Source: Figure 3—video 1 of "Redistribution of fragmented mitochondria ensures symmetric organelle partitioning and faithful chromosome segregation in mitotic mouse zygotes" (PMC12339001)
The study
The authors film mouse zygotes and early embryos, remove chosen proteins acutely, and test what this does to mitochondria, cell division and development. Drp1 is a key regulator of mitochondrial fission.

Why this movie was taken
It follows a live zygote depleted of Drp1 by Trim-Away (Trim21 mRNA plus anti-Drp1 antibody, injected at the pronuclear stage) around the first cleavage division. Left panel: mt-GFP (green, mitochondria). Right panel: H2B-mCherry (red, chromosomes) over what looks like a transmitted-light image; both panels appear to show the same zygote. The caption says "Drp1 Trim-Away (right)", but no separate control is visible in the frames seen. Fluorescence is a spinning-disk Z-projection of eight sections 5 µm apart. The clock (hours_minutes, zero at nuclear envelope breakdown) runs from −03_00 to 06_00. The caption gives 20 min per frame; the number of distinct frames suggests about 15 min, so this is unsure. No scale bar is visible.

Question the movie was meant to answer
Where are the mitochondria relative to the chromosomes over time, and how are they shared between the daughter cells, when Drp1 is depleted?

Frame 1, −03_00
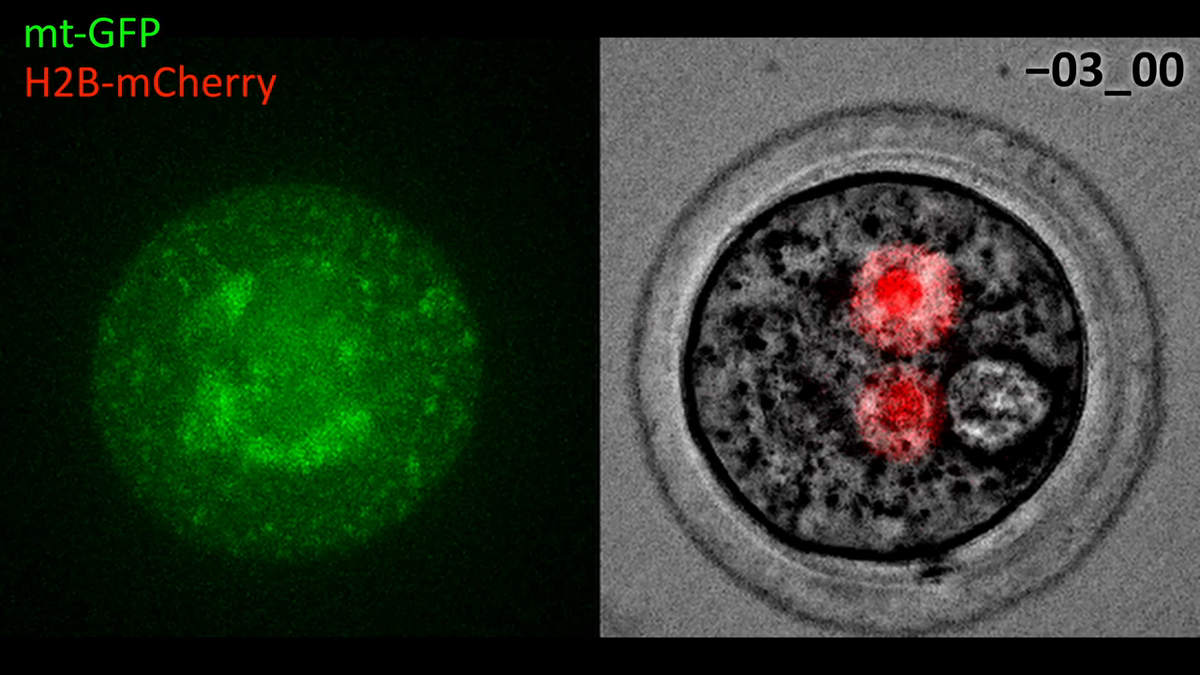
This is a one-cell mouse embryo in late interphase, three hours before nuclear envelope breakdown. The parental genomes are still in two intact pronuclei, which H2B-mCherry shows lying almost side by side near the cell centre, each with a brighter core that is probably chromatin around a nucleolar precursor body. The smaller one, next to what looks like a polar body, is probably maternal.

In other mouse zygotes, each genome first builds its own spindle and the two then align for one anaphase (PMC8563290); cleavage then splits the cytoplasm. Mitochondria do not replicate their mass at this stage, so each daughter depends on the share it inherits. In oocytes, lasting Drp1 knockout makes mitochondria elongate and aggregate, yet acute Drp1 removal during meiosis left them unchanged (PMC9747930). Trim-Away uses Trim21 to send antibody-bound Drp1 to the proteasome, so the test is whether unfragmented mitochondria can still be positioned and shared.

Already the mt-GFP-labelled mitochondria are uneven: the largest clusters flank the pronuclei and form an arc around the smaller one, and separate bright clumps lie out to the cortex. The study's control zygote at this stage has a finer, smoother signal with thin rims around both pronuclei and almost no cortical clumps. Perinuclear gathering is therefore normal, but the lopsided patches and cortical clumps fit early aggregation from lost fission. The haze over the pronuclei may be out-of-focus or unimported GFP.

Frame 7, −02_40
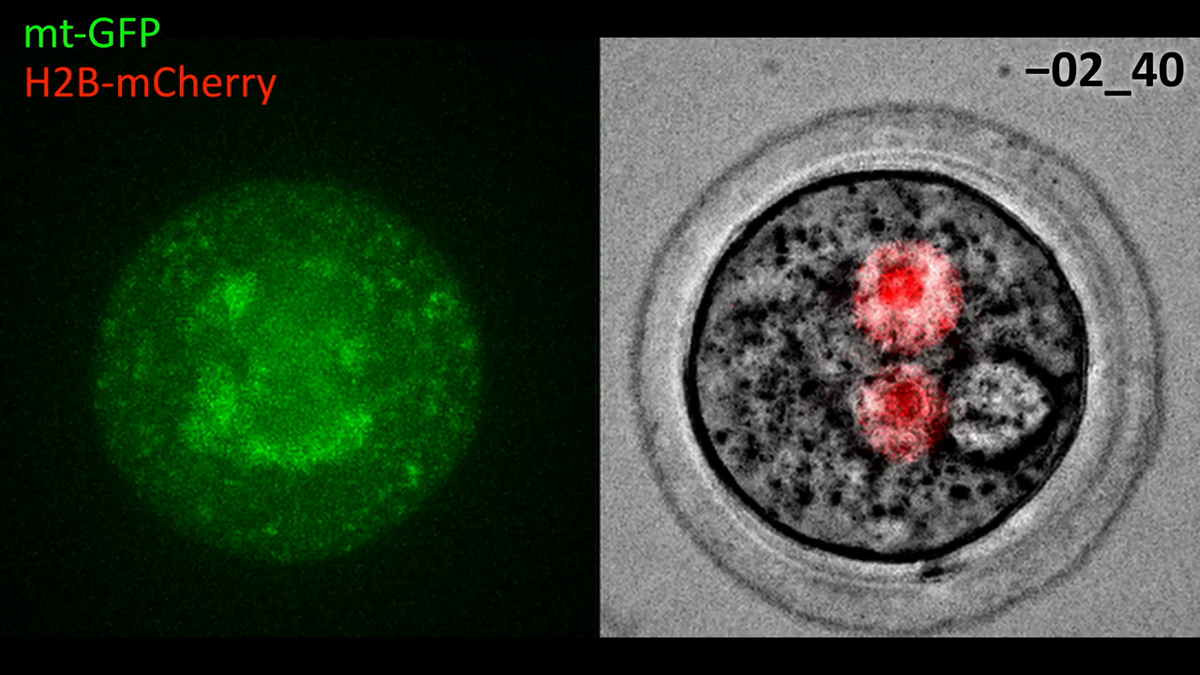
The zygote remains in interphase, probably G2, and its layout has barely changed in 20 minutes. Both pronuclei are still intact and separate, and H2B-mCherry shows no condensing chromosomes around their bright cores.

The useful result is how persistent the mitochondrial clusters are. The large mt-GFP patches beside the pronuclei and the arc around the smaller one keep nearly the same places and outlines, while the small puncta nearer the cortex and the dark cytoplasmic granules have shifted. The cytoplasm is therefore still being stirred, so the clusters are not passing crowds of organelles. They are probably held together by mitochondria that stay joined or tethered without Drp1, or held near the pronuclei by the cytoskeleton. These frames cannot separate those two explanations, nor show whether a control zygote would differ. The patches have not clearly grown, so there is no sign yet of further aggregation.

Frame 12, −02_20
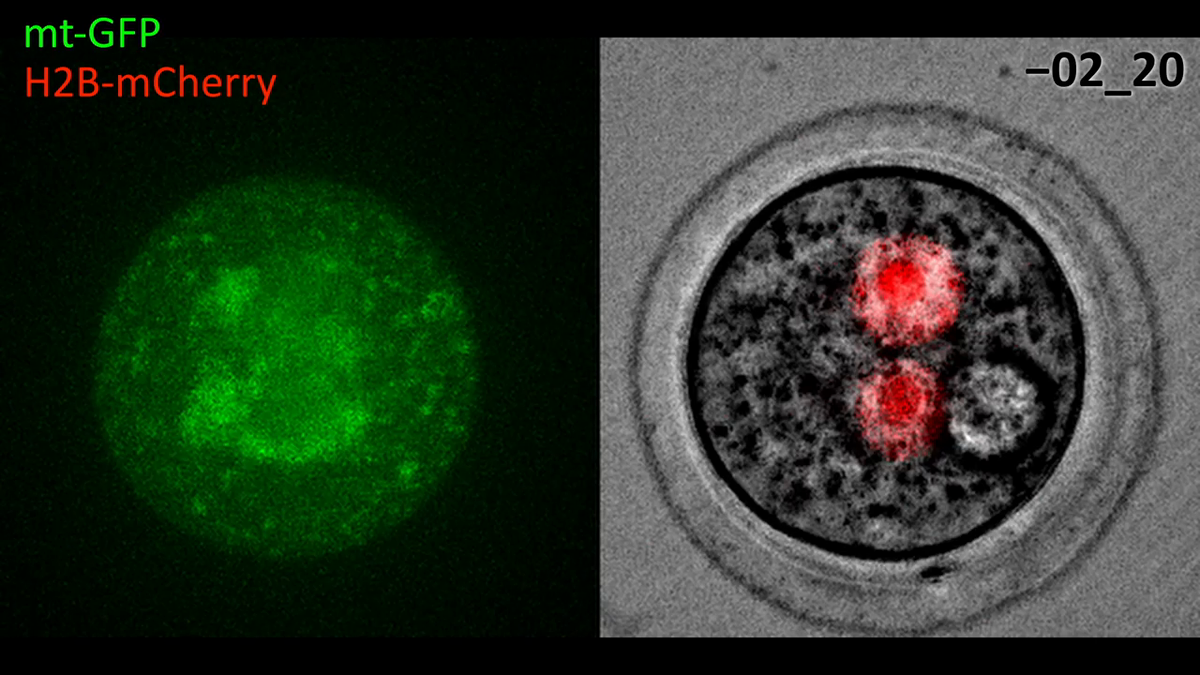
The zygote is still in interphase and has not visibly moved closer to mitosis. Both pronuclei keep their rounded outlines, the narrow gap between them and their bright cores, and H2B-mCherry shows no condensed chromosomes.

The mitochondrial clusters have now held their places for 40 minutes while the granules around them kept rearranging, which strengthens the case for lasting aggregates or anchoring. The cluster beside the larger pronucleus looks a little more diffuse, perhaps from slight loosening or a change in focal depth, but it has not dispersed. The heaviest mt-GFP patches remain on the side of the pronuclei away from the polar body, with the arc around the smaller one. If this imbalance lasts, the share each daughter inherits will depend on where the cleavage plane falls.

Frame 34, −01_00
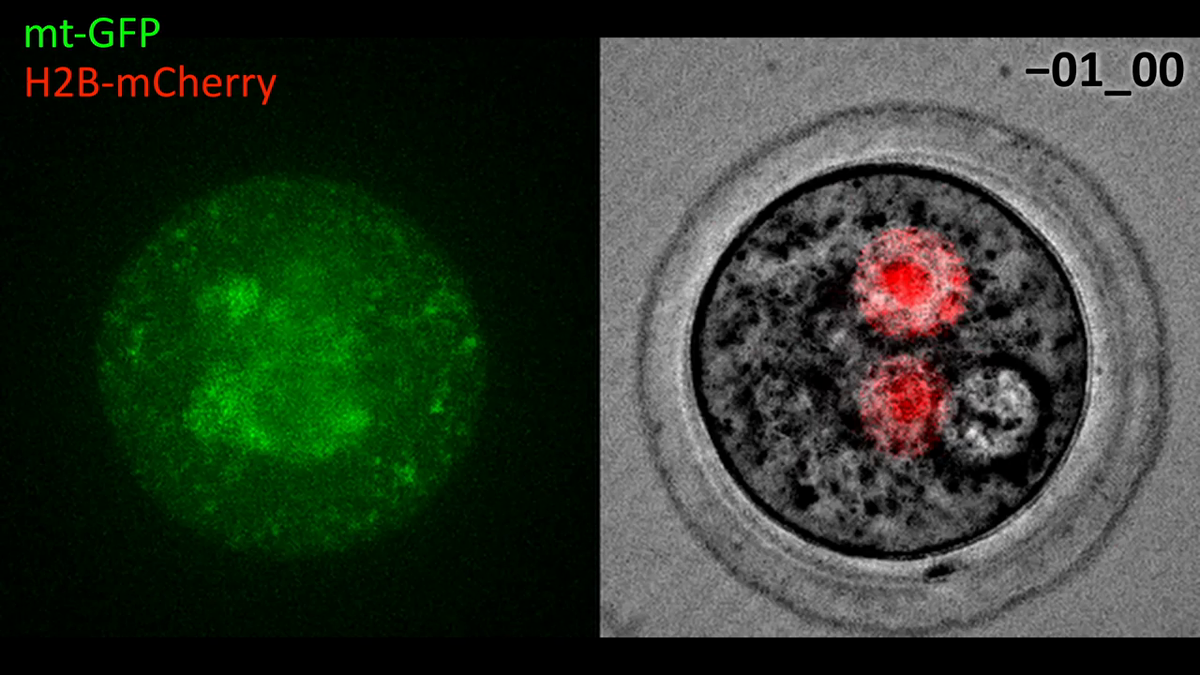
The zygote is still in interphase an hour before nuclear envelope breakdown, and its chromatin shows at most a hint of reorganising. Both pronuclei remain round and separate with their bright cores. In the larger one, H2B-mCherry has gathered into a small dense patch at the rim that persists, perhaps peripheral heterochromatin or the first local compaction, but there are no distinct chromosomes. The pronuclei have not closed the gap between them.

The mitochondrial clusters have now outlasted two hours of granule movement, and they are slowly consolidating. The cluster beside the larger pronucleus is compact again, so its earlier diffuse look was probably a change in focus or a passing fluctuation. Relative to the rest of the cell, the dense mt-GFP cores of this cluster and of the big patch beside the smaller pronucleus cover about 30% more area than at −03_00, while the whole clustered region has shrunk by roughly a tenth. Mitochondria are therefore probably packing into existing clusters, as expected if they join or stick without being cut apart. Puncta near the cortex keep rearranging. The zygote will probably enter mitosis with its mitochondria already unevenly placed around the pronuclei.

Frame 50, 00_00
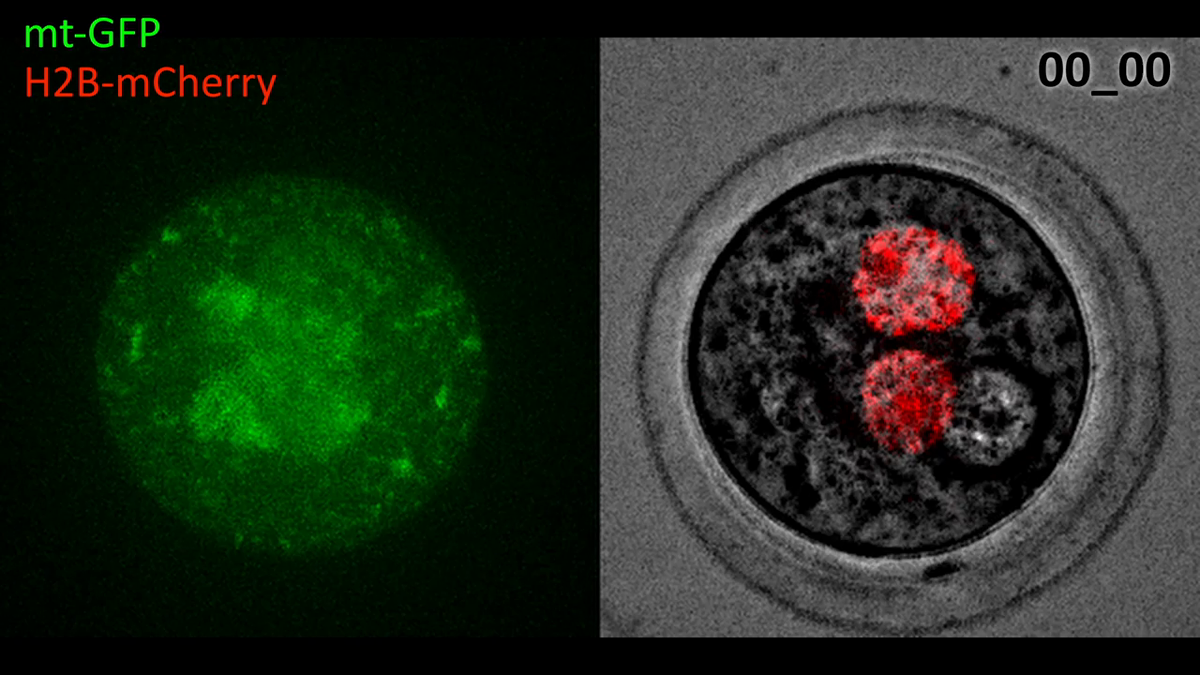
The zygote has entered mitosis: both pronuclei have gone through prophase, with the paternal-sized larger one visibly ahead. Its H2B-mCherry first gathered into clumps at the rim, then between −00_20 and 00_00 coarsened throughout, while the bright core shrank to an off-centre remnant. The nucleolar precursor body is probably dissolving as CDK1 activity rises and condensin compacts the chromatin. The rim patch noted earlier was therefore probably early compaction. The smaller pronucleus is grainier but keeps more of its core. The control zygote also has one pronucleus ahead at 00_00, so this asynchrony is not evidence of a Drp1 defect. Both chromatin masses remain round and separate, so if the envelopes have broken down, as the clock's zero implies, it has only just happened.

The mitochondrial clusters persist into mitosis, although the arc around the smaller pronucleus is less crisp. The brightest mt-GFP clumps near the cortex have become larger without becoming fewer, suggesting that peripheral mitochondria are also clumping. In somatic cells, mitotic kinases activate Drp1 to fragment mitochondria at this point; here no dispersal is seen, as expected if Drp1 is depleted.

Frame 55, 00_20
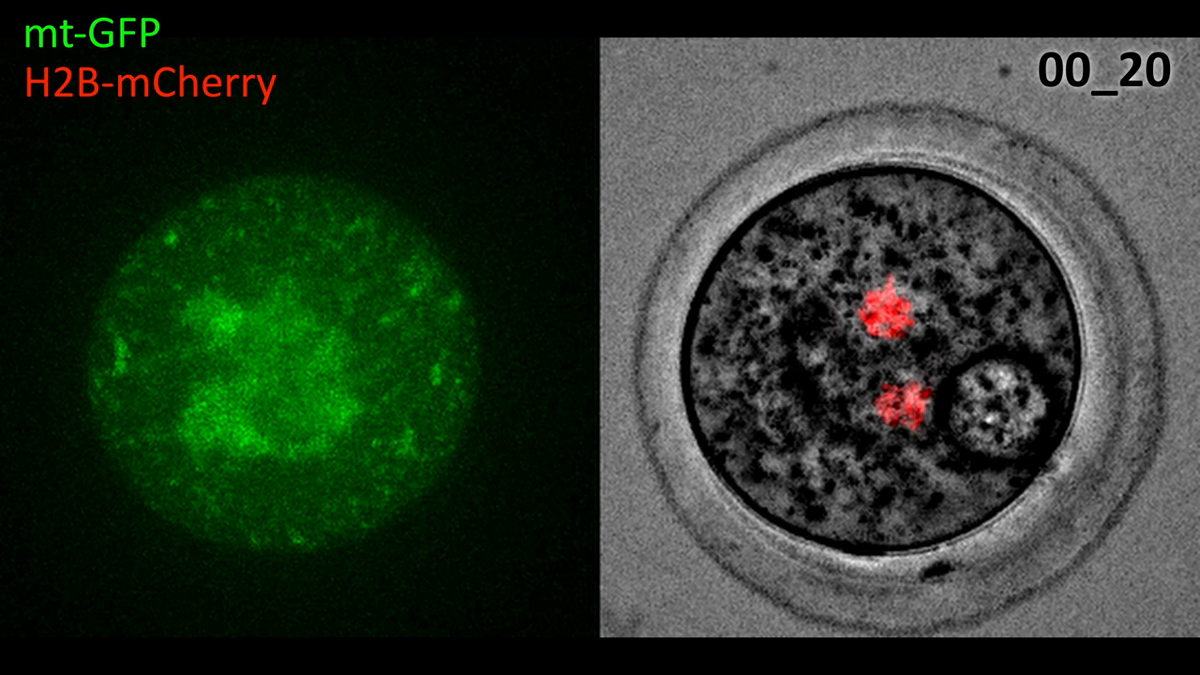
Both pronuclei have broken down and the zygote is now in prometaphase. Within 20 minutes, H2B-mCherry has collapsed from two large rounded masses into two small, knobbly chromosome clusters covering about a quarter of the former area, with no bright cores left, and cytoplasmic granules fill the space the pronuclei occupied. Condensation and inward gathering by cytoskeletal forces probably drive this. The former larger pronucleus's cluster has moved toward the other, with one chromosome or arm still projecting from its far side. The parental genomes remain separate, as expected if each is first building its own spindle, though no spindle is labelled here.

The mitochondrial aggregates have survived loss of the envelopes, so they do not need intact pronuclei to hold them in place. The mt-GFP patches now form a more continuous, sharper-edged mass around and between the chromosomes, perhaps gathered by assembling microtubules. In the control zygote at this stage, mitochondria instead form a smooth, fairly even shell around both chromosome sets. The cortical clumps also persist among smaller puncta.

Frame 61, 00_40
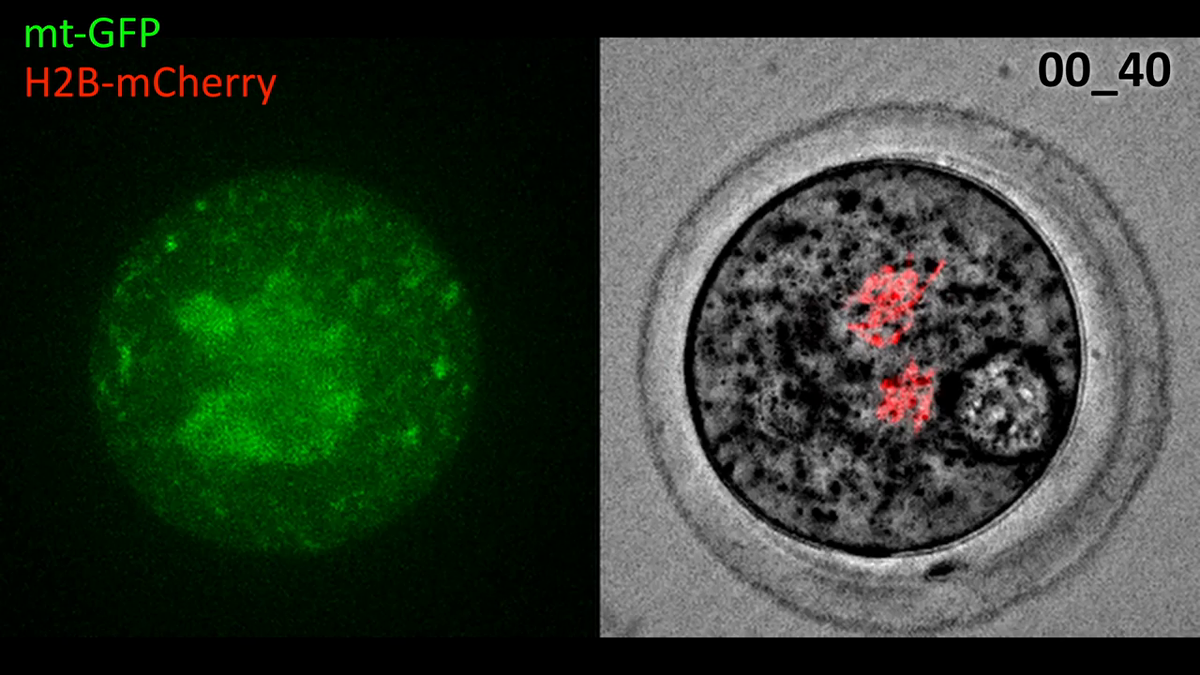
The zygote is still in prometaphase, and its chromosomes are now spreading out from the compact clusters of 20 minutes ago. H2B-mCherry resolves separate rods with gaps between them, most clearly in the former larger pronucleus's set, which has widened and sends one long arm outward. Growing microtubules are probably capturing kinetochores and pushing arms apart as each set's spindle forms, while condensation makes the chromosomes distinct. The two sets have expanded enough to narrow the gap but have not merged or formed a plate. Separate parental sets are normal at this stage, so this alone does not show a defect.

The mitochondria have not dispersed. The mt-GFP mass still surrounds both sets and extends between them, heaviest on the side away from the polar body, and the patch beside the former larger pronucleus's set looks more rounded. Such a mass could hinder the two sets from joining, but no obstruction is visible yet. Small puncta also remain near the cortex.

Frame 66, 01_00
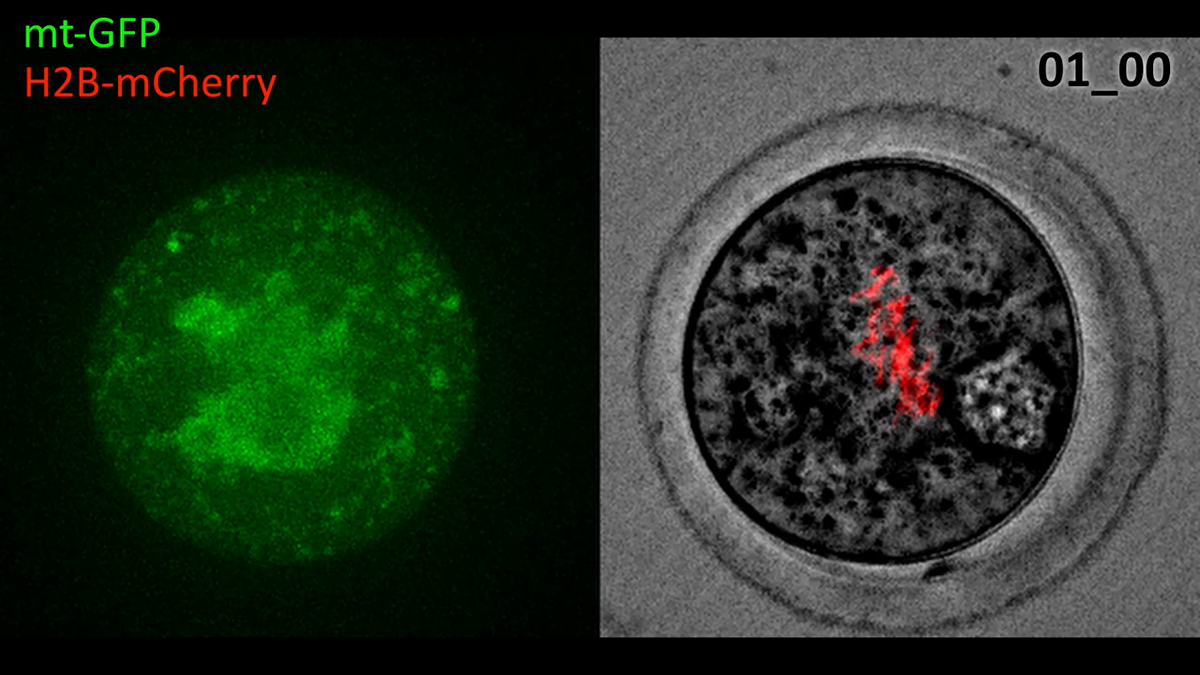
The zygote has brought its two parental chromosome sets into one elongated, ragged band, so it is in late prometaphase. H2B-mCherry now runs without the wide gap from the former larger pronucleus's site to beside the polar body. The end near the polar body is dense, while the other is looser, with a small group almost detached. The two spindles are probably aligning side by side as kinetochore microtubules draw chromosomes toward a shared equator. Chromosomes still stray from the band, so this is not yet a tight metaphase plate.

The mitochondrial mass has therefore not prevented the sets from joining, though it could still affect alignment. Its big patches stay anchored while the chromosomes move, so they are not simply carried along with them. The band also suggests a future division plane: if the spindle axis lies across it, the heaviest mt-GFP patches sit on the side away from the polar body, and that daughter would probably inherit more mitochondria.

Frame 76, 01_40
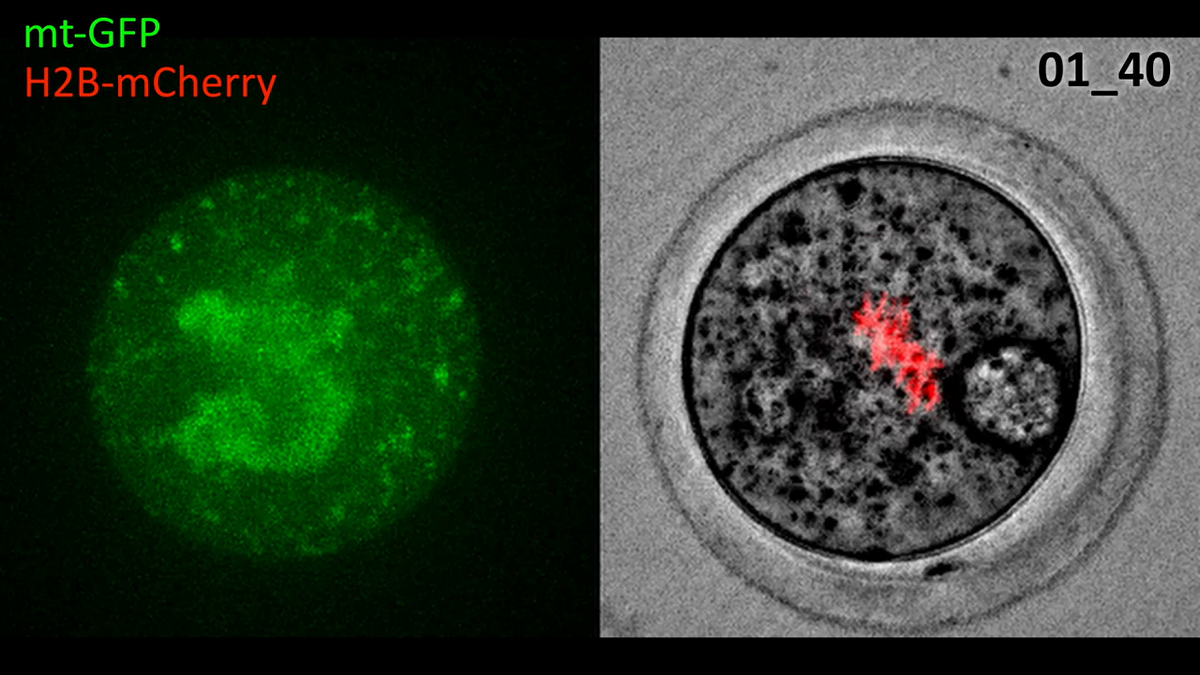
The zygote is tightening its chromosomes into a metaphase-like plate, 1 h 40 min after envelope breakdown. The straggling group at the band's far end was drawn in by 01_20. H2B-mCherry now forms a shorter, more even band with arms projecting from its edges, and no chromosome is clearly detached. Kinetochores have probably gained balanced attachments to opposite poles. The sister chromatids have not separated; in other mouse zygotes the chromosomes take about an hour to gather and hold at metaphase for roughly another hour (PMC4725770), so this is not evidence of delay.

The mt-GFP aggregates stayed largely in place but now join into a clearer C-shaped mass, with a darker bay beside the plate. That bay continues a gap between the two big patches that was there in interphase, so spindle exclusion may have cleared it further but is not needed to explain it. In the control zygote, mitochondria ring the spindle region on all sides. The plate has also tilted slightly and points roughly toward the polar body, so that body probably lies near the future cleavage plane and was a poor landmark for my earlier prediction. Unequal inheritance remains likely, because about 70% of the clustered mt-GFP signal lies on one side of the plate.

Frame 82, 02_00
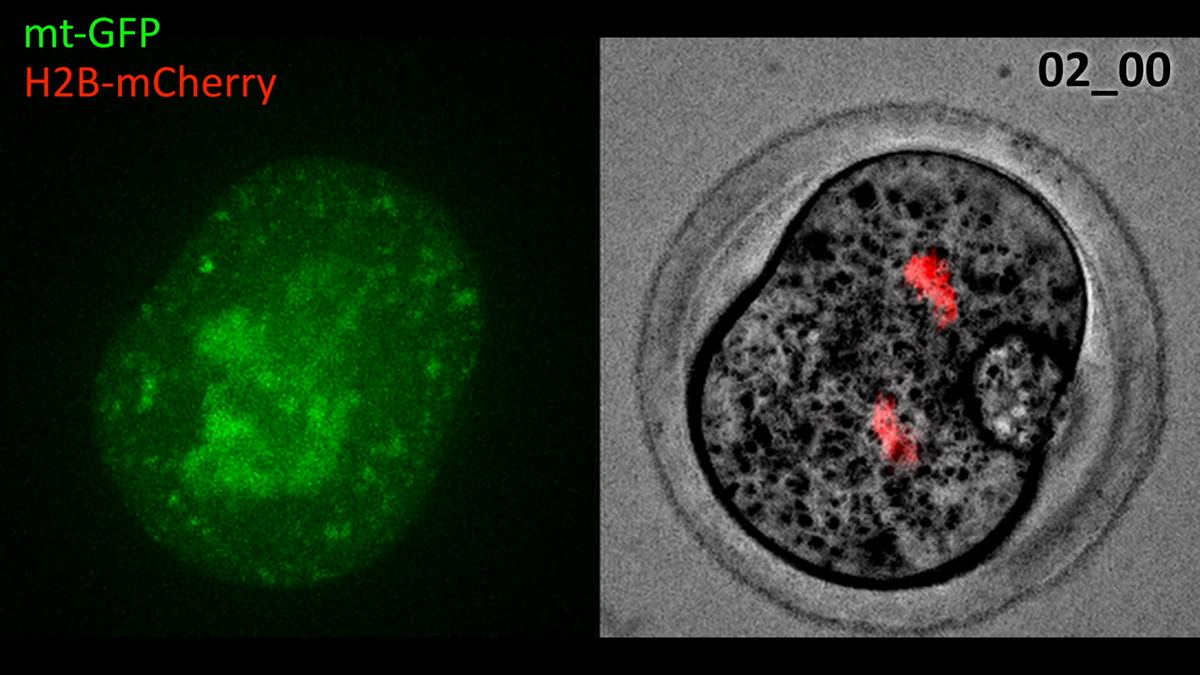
The zygote has gone from metaphase to late anaphase within 20 minutes, and cytokinesis has begun. H2B-mCherry now marks two compact, roughly parallel sets well apart, with no lagging chromosome or bridge visible between them. Cohesin was therefore probably cleaved on schedule, and Drp1 loss has not visibly blocked segregation; the control zygote is at most about 20 minutes ahead. The cell has lengthened along the spindle axis, and its cortex is indented, most clearly opposite the polar body. RhoA-driven actomyosin probably powers this early furrow. The future plane runs close to the polar body, supporting my last correction.

The mitochondrial mass has rearranged but not split into two equal groups. The C shape has become a blockier aggregate straddling the division plane: about three quarters of the clustered mt-GFP signal lies in the slightly larger half of the cell, and a fainter extension reaches the other chromosome set. In the control zygote the two halves hold nearly equal signal. Spindle elongation and cytoplasmic flow probably deformed the mass. Unequal inheritance now looks more likely, but the furrow has not yet fixed each share.

